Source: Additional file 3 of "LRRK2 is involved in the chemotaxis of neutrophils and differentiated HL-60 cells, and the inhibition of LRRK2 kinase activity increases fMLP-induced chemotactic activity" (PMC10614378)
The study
The authors reduce or inhibit the kinase LRRK2 in mouse neutrophils and in HL-60 cells differentiated into neutrophil-like cells with DMSO (dHL-60), and test migration and mitochondrial function.

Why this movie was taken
It belongs to the two-dimensional chemotaxis assays in Dunn chambers. The listed caption is for a figure; from file order and the text it is most likely dHL-60 cells expressing irrelevant (control) shRNA, cultured with doxycycline, the comparison for two Lrrk2 shRNA lines. This assignment is not labelled in the frames. Cells are attached to a coverslip, with 10 nM fMLP in the outer well; which side of the image faces that well is not stated. Single panel, transmitted light, no fluorescent marker. Coloured dots and lines are tracking overlays for selected cells; colours only tell tracks apart. Images every 15 s for 30 min (120 frames). No clock or scale bar is visible.

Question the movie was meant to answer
How do individual cells move in an fMLP gradient, in speed and direction, as a reference for the Lrrk2 shRNA cells?

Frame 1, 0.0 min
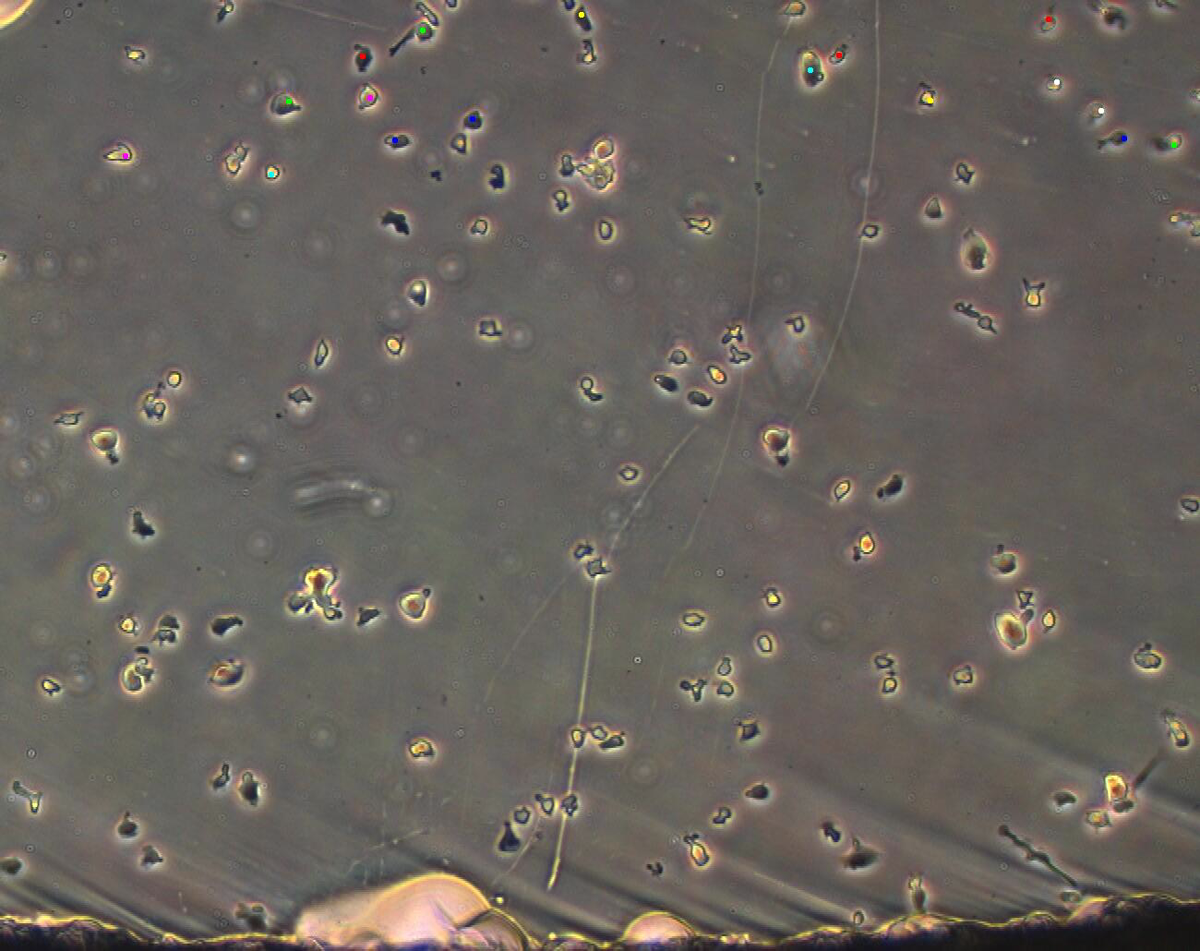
These are neutrophil-like dHL-60 cells, probably the control-shRNA population, attached to glass in a Dunn chamber, where fMLP diffuses from the outer well across the bridge. In neutrophils generally, formyl peptide receptors sense fMLP through Gi. Rac and Arp2/3-driven actin then push out a leading edge, while RhoA and myosin II contract the rear, so a small difference in receptor occupancy across the cell can become a polarised, crawling shape. LRRK2, a kinase that phosphorylates Rab GTPases, is the protein under study. These cells should retain it, so their speed and direction set the reference for the knockdown lines.

The population is already adherent and mixed in shape. Many cells are flattened and phase-dark with angular protrusions, and a few are drawn out with narrow tails, which suggests that they are already polarised or crawling. Others remain rounded and bright, so they are probably thicker and less spread, and several sit in small clumps where neighbours could hinder movement. The long axes of elongated cells share no obvious direction. The tracked cells, marked by dots without trails, lie mostly on the side away from the dark chamber edge. One frame cannot show motility, and shape alone does not reveal where the fMLP source lies.

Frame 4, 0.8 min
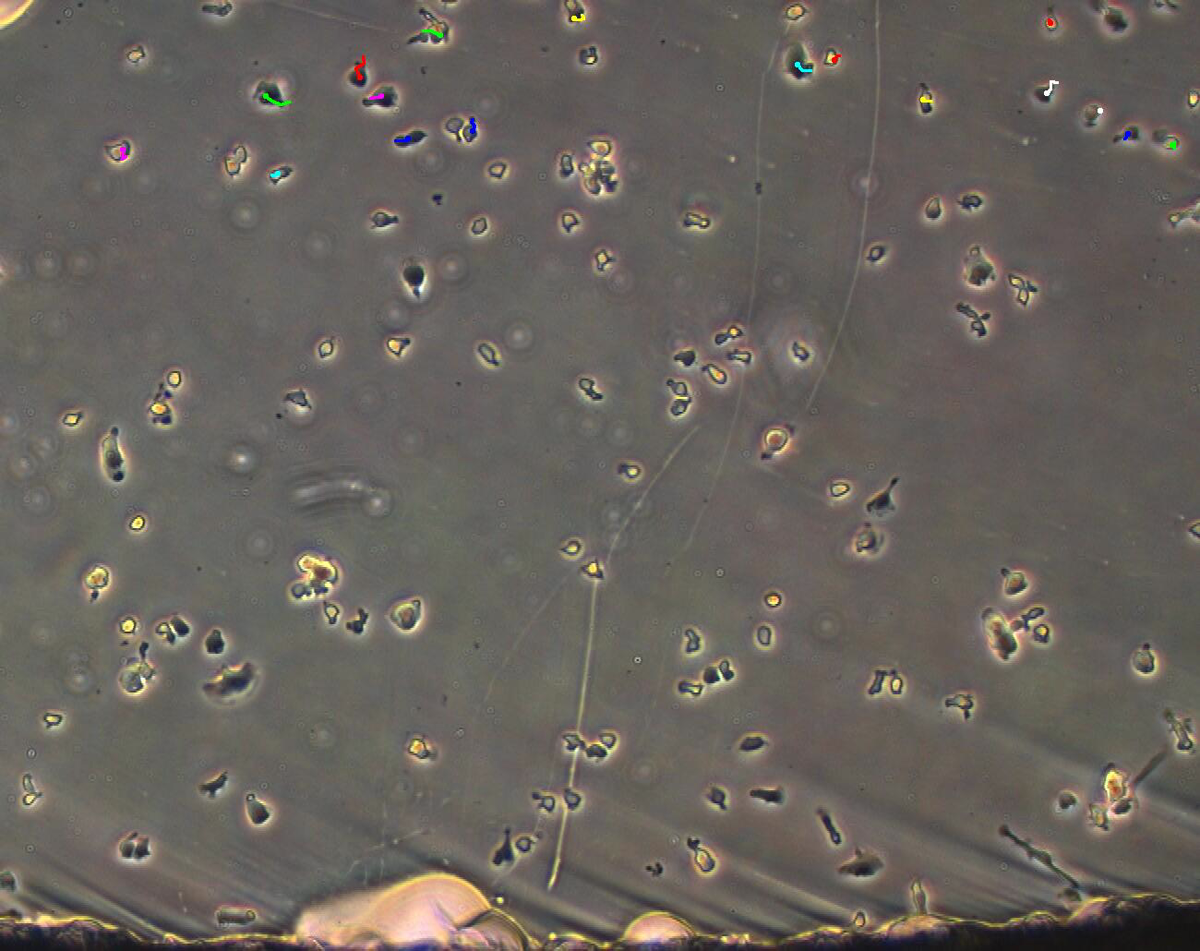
The cells are actively crawling and remodelling within 15-s steps, as expected of fast actin turnover, but the population has not yet committed to one direction. The tracked cells that moved most covered a cell length or less, and their short trails point different ways even between neighbours, while others stayed nearly in place. Polarity is similarly mixed. One mid-field cell drew out a narrow tail behind a broadening front facing the dark chamber edge, whereas another developed a broad end facing away from that edge with its tail behind it. Myosin II contraction probably narrows such rears while Arp2/3-driven actin expands the fronts.

Spreading is also reversible: a thick, bright cell flattened and darkened, while a dark, spread cell drew in and became round and bright. Such cycles probably reflect shifts between protrusion and contraction. Mixed headings could mean random motility, a shallow or still-forming gradient, or simply too short an interval; 45 s cannot separate these.

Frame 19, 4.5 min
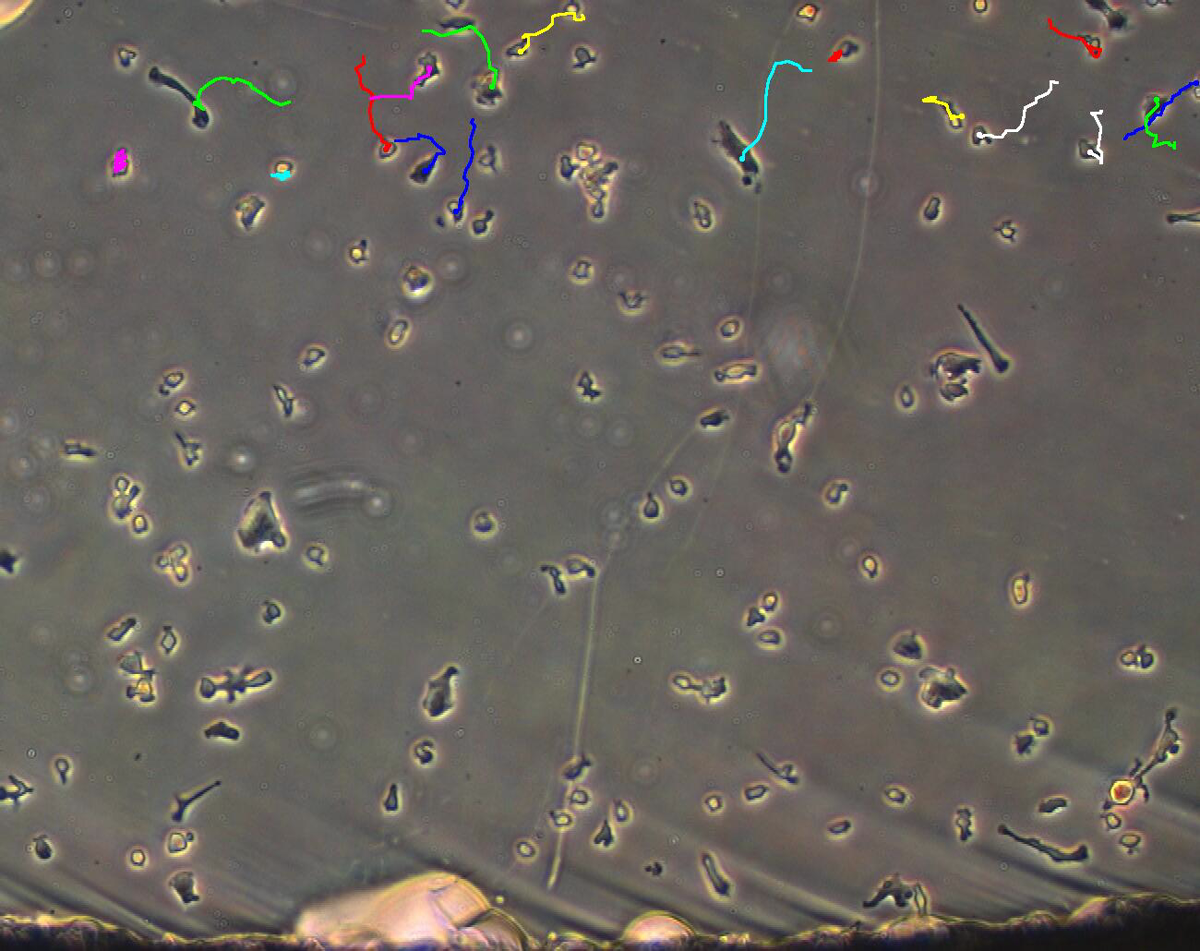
Many of the motile cells are now turning toward the dark chamber edge, the first sign that they may share a directional cue, probably the fMLP gradient. Several tracked cells first crawled sideways and then curved that way, each covering several cell lengths, so their fronts seem to steer gradually, as expected if gradient sensing biases Rac-driven protrusion at an existing front. A large untracked cell also advanced toward that edge while its outline changed from rounded to triangular to elongated.

The response is uneven. At least two tracked cells headed away, two barely moved, and a large, bright cell within a clump flattened into a dark triangle while drifting away from the edge. Contacts may add to this: a multi-armed cell or cluster stayed in place while smaller cells met it and one apparently left.

The bias weakens purely random motility as an explanation, but with few tracks and no marked source, it does not yet establish chemotaxis.

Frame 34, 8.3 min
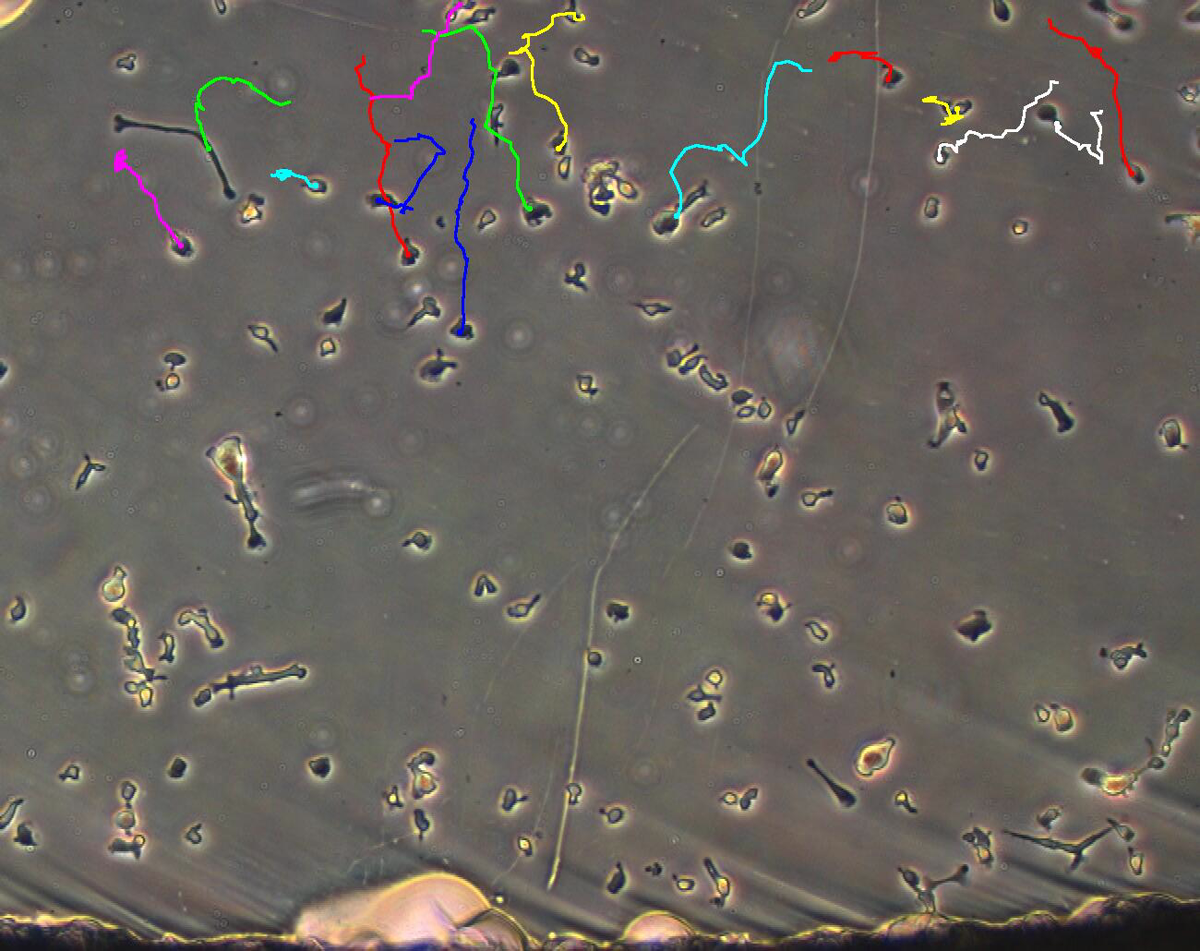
The bias toward the dark chamber edge has strengthened: several tracked cells now hold a fairly straight course that way for several cell lengths, implying fronts that persist rather than being rebuilt at each step. The left-hand cell that had only jittered on the spot set off toward that edge after about 5.8 min, so late responders are joining. This fits chemotaxis, with receptor signalling probably stabilising Rac-driven protrusion on one side. Others disagree: two right-hand tracked cells crawled out of the field sideways, a third has reached the opposite border heading away, one swung sideways before turning edgeward, and a few still barely progress.

Front and rear are poorly coordinated in some cells. One tracked cell is now a long, bent strand between two dark ends, either a rear that has not released or two competing fronts. The large triangular cell shifted its bulk away from the edge, leaving a thin process ending in a dark, apparently attached foot. Elsewhere, the large cell below it rounded up and slowed, so polarity is still reversible.

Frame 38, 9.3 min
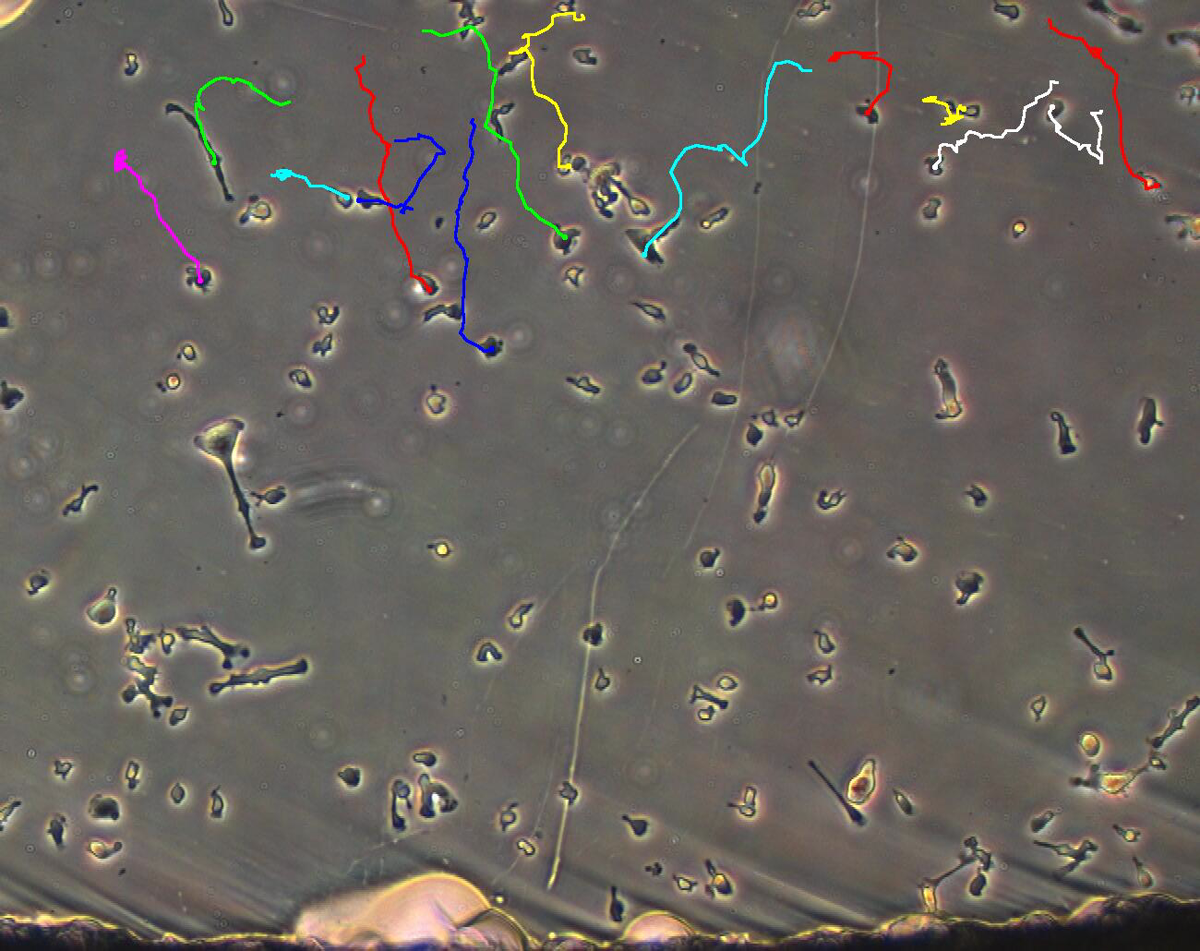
The population keeps its bias toward the dark chamber edge, but rear release now appears to limit some cells. The long bent strand straightened and shortened as its far end slid in, mostly after 8.8 min, while its edgeward end barely moved. This favours a late-releasing rear over two competing fronts, with myosin II pulling probably overcoming adhesion there. An untracked cell near the edge shows the opposite phase: its tail tip stayed fixed as its broad front advanced edgeward, drawing the body thin. The large triangular cell likewise stretched between its fixed foot and a flaring end that moved away from the edge.

Steering remains adjustable. Several tracked cells continued edgeward, and a right-hand cell turned that way, but the straightest runner veered sideways. An untracked dark cell elongated and crawled away from the edge, briefly showing a bright, rounded rear, probably contracting. Such exceptions suggest that the cue biases polarity without dictating it.

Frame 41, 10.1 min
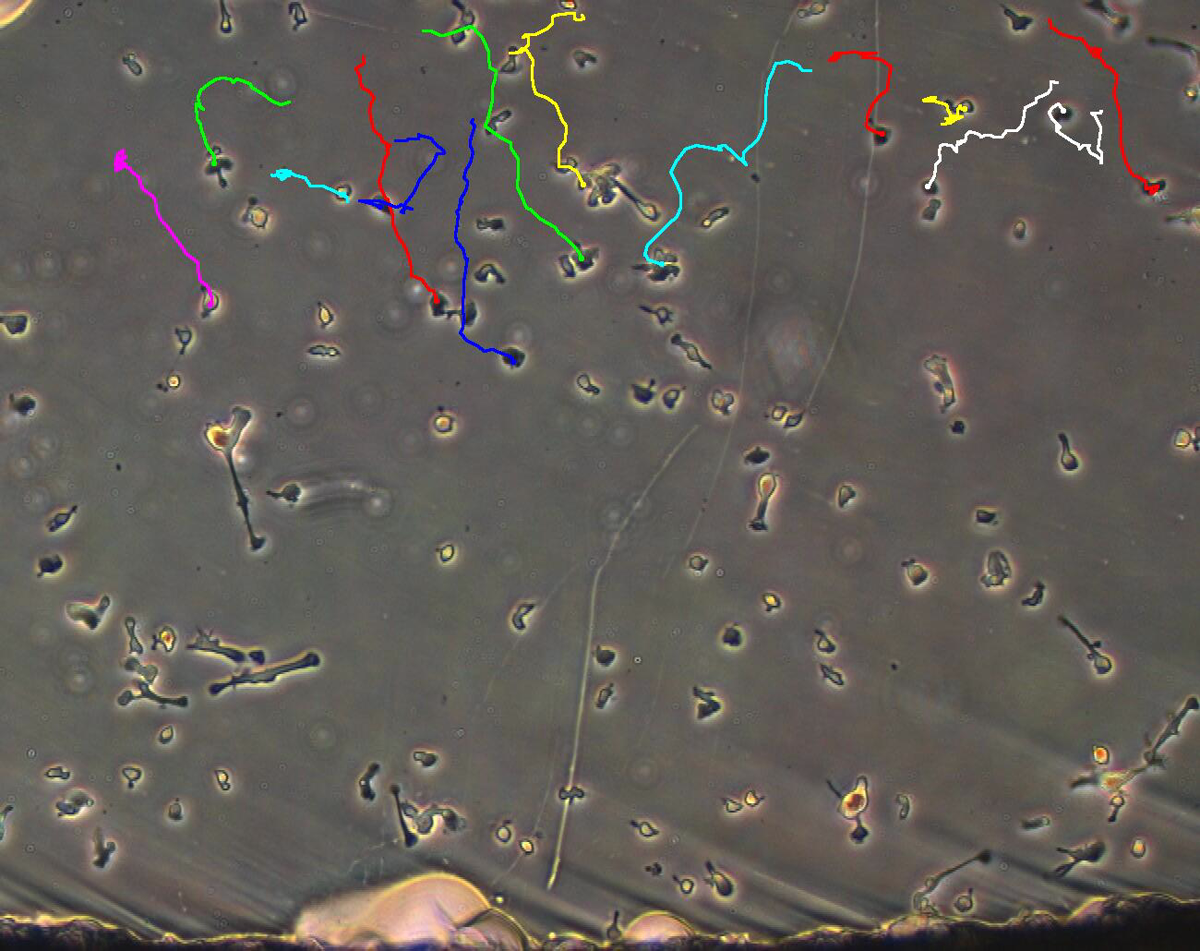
The delayed rear has now let go, but the cell paid for it in polarity. The long tracked strand collapsed within about 30 s into a compact, lobed cell: its far end slid in and its edgeward end also drew back slightly. It therefore gained little ground, and myosin II contraction probably pulled in the whole cell, leaving a front to rebuild.

Near the edge, a stretched cell's tail tip held until about 9.8 min, then began to withdraw while its front edged forward, as a bright neighbour came to overlie it. The large anchored cell still cannot leave its fixed foot, although its flared end narrowed into lobes. Another cell lengthened a thin process away from the edge while its bright body stayed put.

Most motile tracked cells kept advancing edgeward, but several now share a sideways component, and two moved mainly sideways. Stationary feet argue against drift, so the gradient may be slightly oblique, or individual fronts may simply be wandering.

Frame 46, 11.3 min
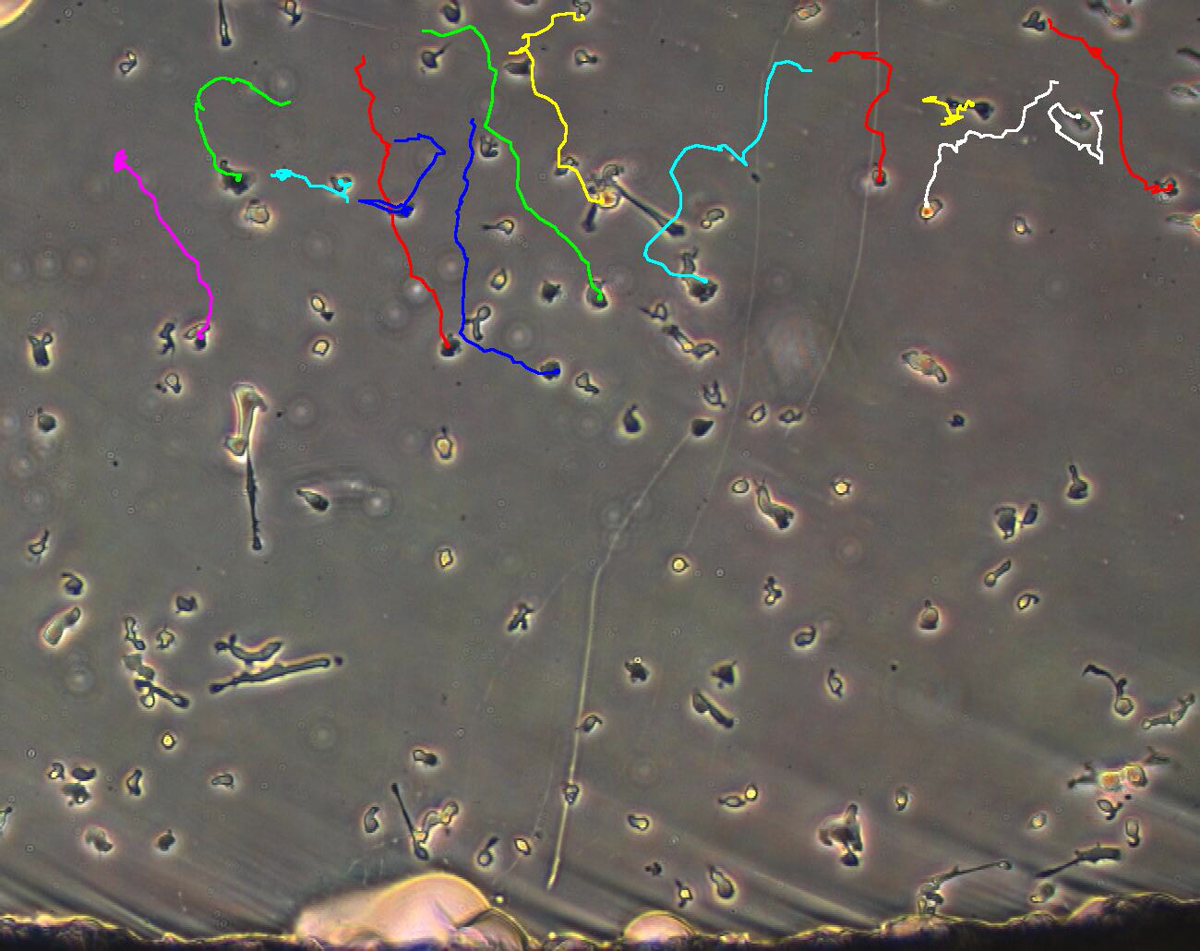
Rear release, which had cost the long strand its polarity, now happens in another cell while its front keeps going. The untracked cell with a thin process was pulled from both ends until about 10.8 min: its bright body crept edgeward while the far tip edged slightly the other way, close to a small neighbour. The tip then let go within about 15 s, and the process shortened and bent as the body continued edgeward. That suggests the tension had dropped, probably after adhesion failed under myosin II pulling. It also makes the body the working front, with the process becoming the rear.

The large anchored cell still keeps its foot, yet merged its two lobes into one broad front pointing away from the edge.

Among tracked cells, at least four advanced edgeward, including the left-hand late starter. The long-distance cell and its left-hand neighbour again moved mainly sideways, joined by a mid-field cell and the far-right runner, while the collapsed strand crawled off obliquely as a compact cell. An edgeward bias persists with variable headings; some wandering is likely, though an oblique gradient remains possible.

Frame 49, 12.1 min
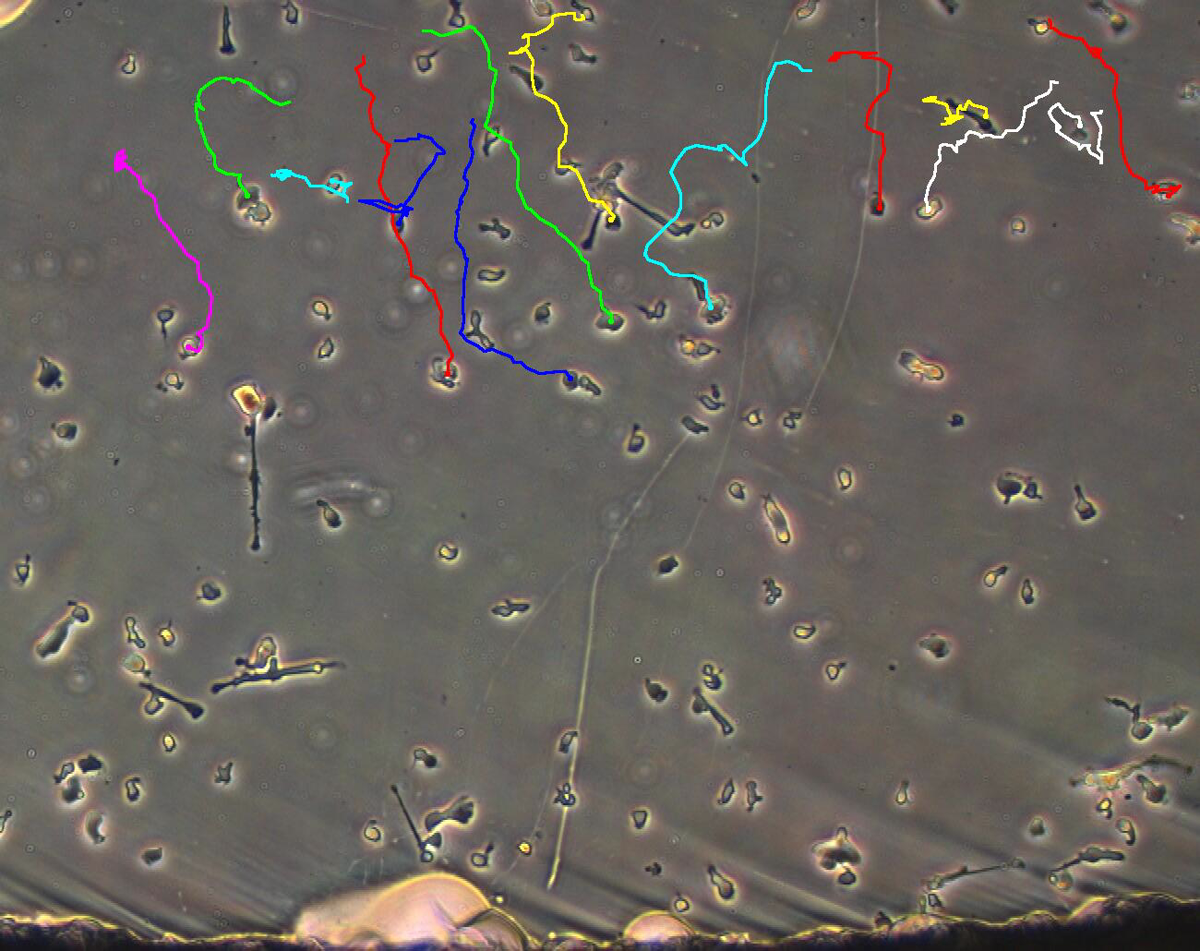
The edgeward bias reasserts itself as several fronts correct their course. The tracked cell that had swung sideways turned sharply toward the dark chamber edge, and at least four others gained ground that way. This reduces the case for an oblique gradient and fits wandering fronts being re-steered, probably by receptor-biased Rac activity. Exceptions remain: one kept moving sideways into a neighbour, the far-right runner doubled back, and the left-hand late starter hooked sideways.

The large anchored cell gathered its cytoplasm into a compact, bright body at the end away from the edge, leaving a longer thin process to its fixed foot. Its far margin barely advanced, so this was mainly internal retraction, probably myosin II-driven, rather than productive crawling.

By contrast, the cell that had released its process continued edgeward with the tail following, supporting the body as its front. Mid-field, a rounded, bright cell became flat and dark between 11.6 and 11.8 min, showing how quickly spreading can resume.

